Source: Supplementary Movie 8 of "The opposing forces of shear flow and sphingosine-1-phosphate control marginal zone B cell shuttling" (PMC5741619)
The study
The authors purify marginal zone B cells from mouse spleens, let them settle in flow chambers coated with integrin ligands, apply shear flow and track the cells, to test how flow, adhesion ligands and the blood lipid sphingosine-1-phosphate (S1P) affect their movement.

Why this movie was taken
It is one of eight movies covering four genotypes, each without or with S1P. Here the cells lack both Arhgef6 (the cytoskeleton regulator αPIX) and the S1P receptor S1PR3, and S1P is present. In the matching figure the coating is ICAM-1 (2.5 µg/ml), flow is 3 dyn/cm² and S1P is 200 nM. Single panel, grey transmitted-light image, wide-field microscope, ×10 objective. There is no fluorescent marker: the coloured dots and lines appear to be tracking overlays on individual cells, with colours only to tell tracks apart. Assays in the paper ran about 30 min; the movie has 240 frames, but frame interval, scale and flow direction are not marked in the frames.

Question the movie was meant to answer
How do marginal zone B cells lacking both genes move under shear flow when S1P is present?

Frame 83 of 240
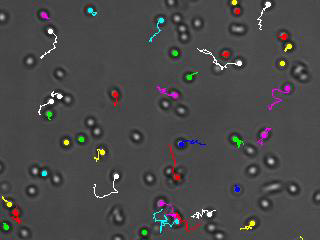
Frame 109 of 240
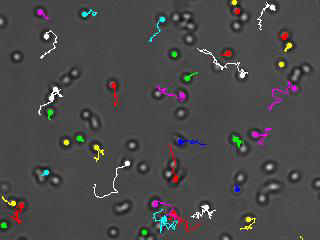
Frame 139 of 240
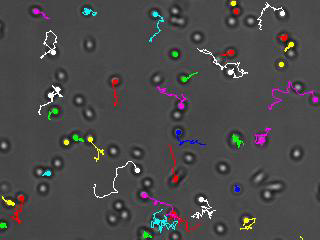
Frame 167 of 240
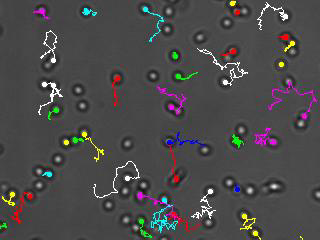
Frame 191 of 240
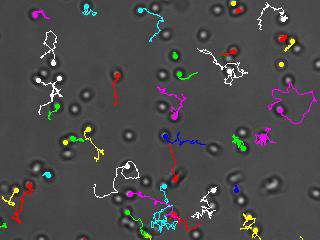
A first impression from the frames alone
A net heading emerges from wandering, turning paths. Seen: step by step the cells turn, pause and reverse, yet about 20 of 23 reliably followed displaced cells end nearer the same edge, while anchored cells barely shift. Inference: flow biases turning or front stability rather than setting a fixed heading. T cells crawl upstream on ICAM-1 through LFA-1 in other work, so upstream is the likely direction, but flow direction is not marked here.

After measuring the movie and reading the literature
Wandering B cells gain ground upstream
In this movie about 21 of 24 marginal zone B cells that travelled more than a cell's width ended nearer one edge, very probably upstream, despite looping paths, and the paper itself already reports and plots this lean.

The tests that would settle the reader's interpretation, stopping and reversing the flow, cannot be run: no such movie is supplied. What follows is what can be seen in six movies.

Marginal zone B cells lacking Arhgef6 and S1pr3, given S1P, crawl in loops and reversals, yet 21 of 24 cells that moved more than about one cell width end nearer the top edge (automatic tracking 20 of 24). Left and right are even. Counting barely moving cells too, the lean fades to 28 of 46. Unlabelled cells lean the same way (44 of 56 fragments) and anchored cells stay put, so neither choice of cells nor drift explains it. Four of five other movies show the lean; Movie 6, Arhgef6-/- with S1P, does not (7 of 13). Flow is not marked on the frames, but the plots draw it downwards and the captions say cells migrate up it, so top is very probably upstream.

How does a wandering cell gain ground? In this movie, cells moving sideways turn upwards in 58 of 81 cases at an 8-frame step, but only 77 of 136 at 5 frames, where chance is not excluded, and 51 of 84 at 12. Pooled over the five leaning movies it is 57 to 65%, and it survives leaving out this movie or Movie 4. Movies 1 and 5 alone show no reliable bias. Pooled paths are also somewhat straighter when heading up. Pooled step length does not differ, although Movies 4 and 7 have longer upward steps at some step sizes. Simulated walks with steering, front stability or drift give overlapping values. So 'turning or front stability' fits, but its two halves cannot be separated, and a speed difference is not fully excluded.

The source paper reports the main result. Fig. 7 plots this condition with a positive migration index and low straightness. Fig. 1 shows no lean without flow and a growing one with flow at constant speed, and the text says cells re-orient their polarity. Figs 5 and 6 show S1P lowering the index with little change in speed. Supplementary Fig. 9 repeats the double knockout without S1P over ICAM-1 doses. T cells do the same through LFA-1, and a wind-vane tail has been proposed to steer them.

What remains is a step-level hint that turning bias is lost in Movie 6 (29 of 71 against 165 of 254). Its untreated control was not opened and it is one movie. The finding is real, ordinary and already published.

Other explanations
1. Stage or image drift: 9 anchored cells do not move up; 7/13 in Movie 6. <1%. 
2. Choice of overlaid cells: unlabelled fragments lean equally, 44/56. ~2%. 
3. Passive push by flow: would go downstream if up is upstream; depends on that inference. ~3%. 
4. Faster when heading up, or additive upstream drift: simulations that reach the observed end-point lean give 0.35-0.98 px longer up-steps; pooled difference 0.15, 0.23, -0.02 px with CIs up to about 0.8. Against a clean rejection: Movie 4 (0.45 px at 5 frames, 1.16 at 12) and Movie 7 (1.59 at 5, 1.87 at 12, but -0.82 at 8) have longer up-steps, Movie 7 on very few down-steps. Not excluded. ~10%. 
5. Front stability alone, without signed turning: gives 14-32 degrees less turning and 53-64% sideways turning in simulation; pooled data 12-19 degrees and 57-65%. Cannot be separated from steering; ~30% as the main or joint route, already included in the best explanation. 
6. Unrecorded ligand or chemical gradient: untestable here; the source's zero-flow control argues against it. ~3%.

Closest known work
Nearest: PMC5741619 itself (opened): same cells, condition and lean, with flow titration including zero; what is left is only the step-level turning statistics. 
PMC10651737 (review, passages opened): upstream crawling on ICAM-1 via LFA-1, lists marginal zone B cells citing the source, describes the passive wind-vane uropod for T cells and loss of upstream heading on pure ICAM-1 when flow stops. Differs: T cells, no MZB turning analysis in the passages read. 
PMC8058417 (passages opened): front LFA-1 and rear VLA-4 adhesiveness explains upstream or downstream choice; mechanotransduction debated. 
PMC6527389 and PMC13741953 (search abstracts only): T cells and KG-1a cells upstream on ICAM-1. 
Valignat 2013 and 2014 not opened (the id tried was not available); known here through the review.

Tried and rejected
Tracker: one coding error, then broken tracks, then stitched with some mis-links, so end points were re-paired by eye. The turning tests still use the automatic tracks. Rejected: drift, overlay selection, sideways lean (at lag 8 this movie does show a small rightward mean cosine 0.15, CI 0.04-0.25, and at lag 5 longer rightward steps, both absent at other lags). 
Results against or weak: no lean without a displacement threshold, 28/46; turn bias includes chance at 5 frames in this movie; Movies 1 and 5 alone show none: Movie 1 65/120, 35/61, 37/67; Movie 5 32/57, 16/35, 22/42; step length depends on heading in Movies 4 and 7 at some lags; Movie 7 turning size at 8 frames is larger going up, +22 degrees. 
Simulation control: 49-50% sideways turning with no bias, rising for steering but also for stability, speed and drift biases. Not run: run length, flow off, flow reversed, Movies 2 and 3. Searches returned no marginal zone B cell turning-angle study.

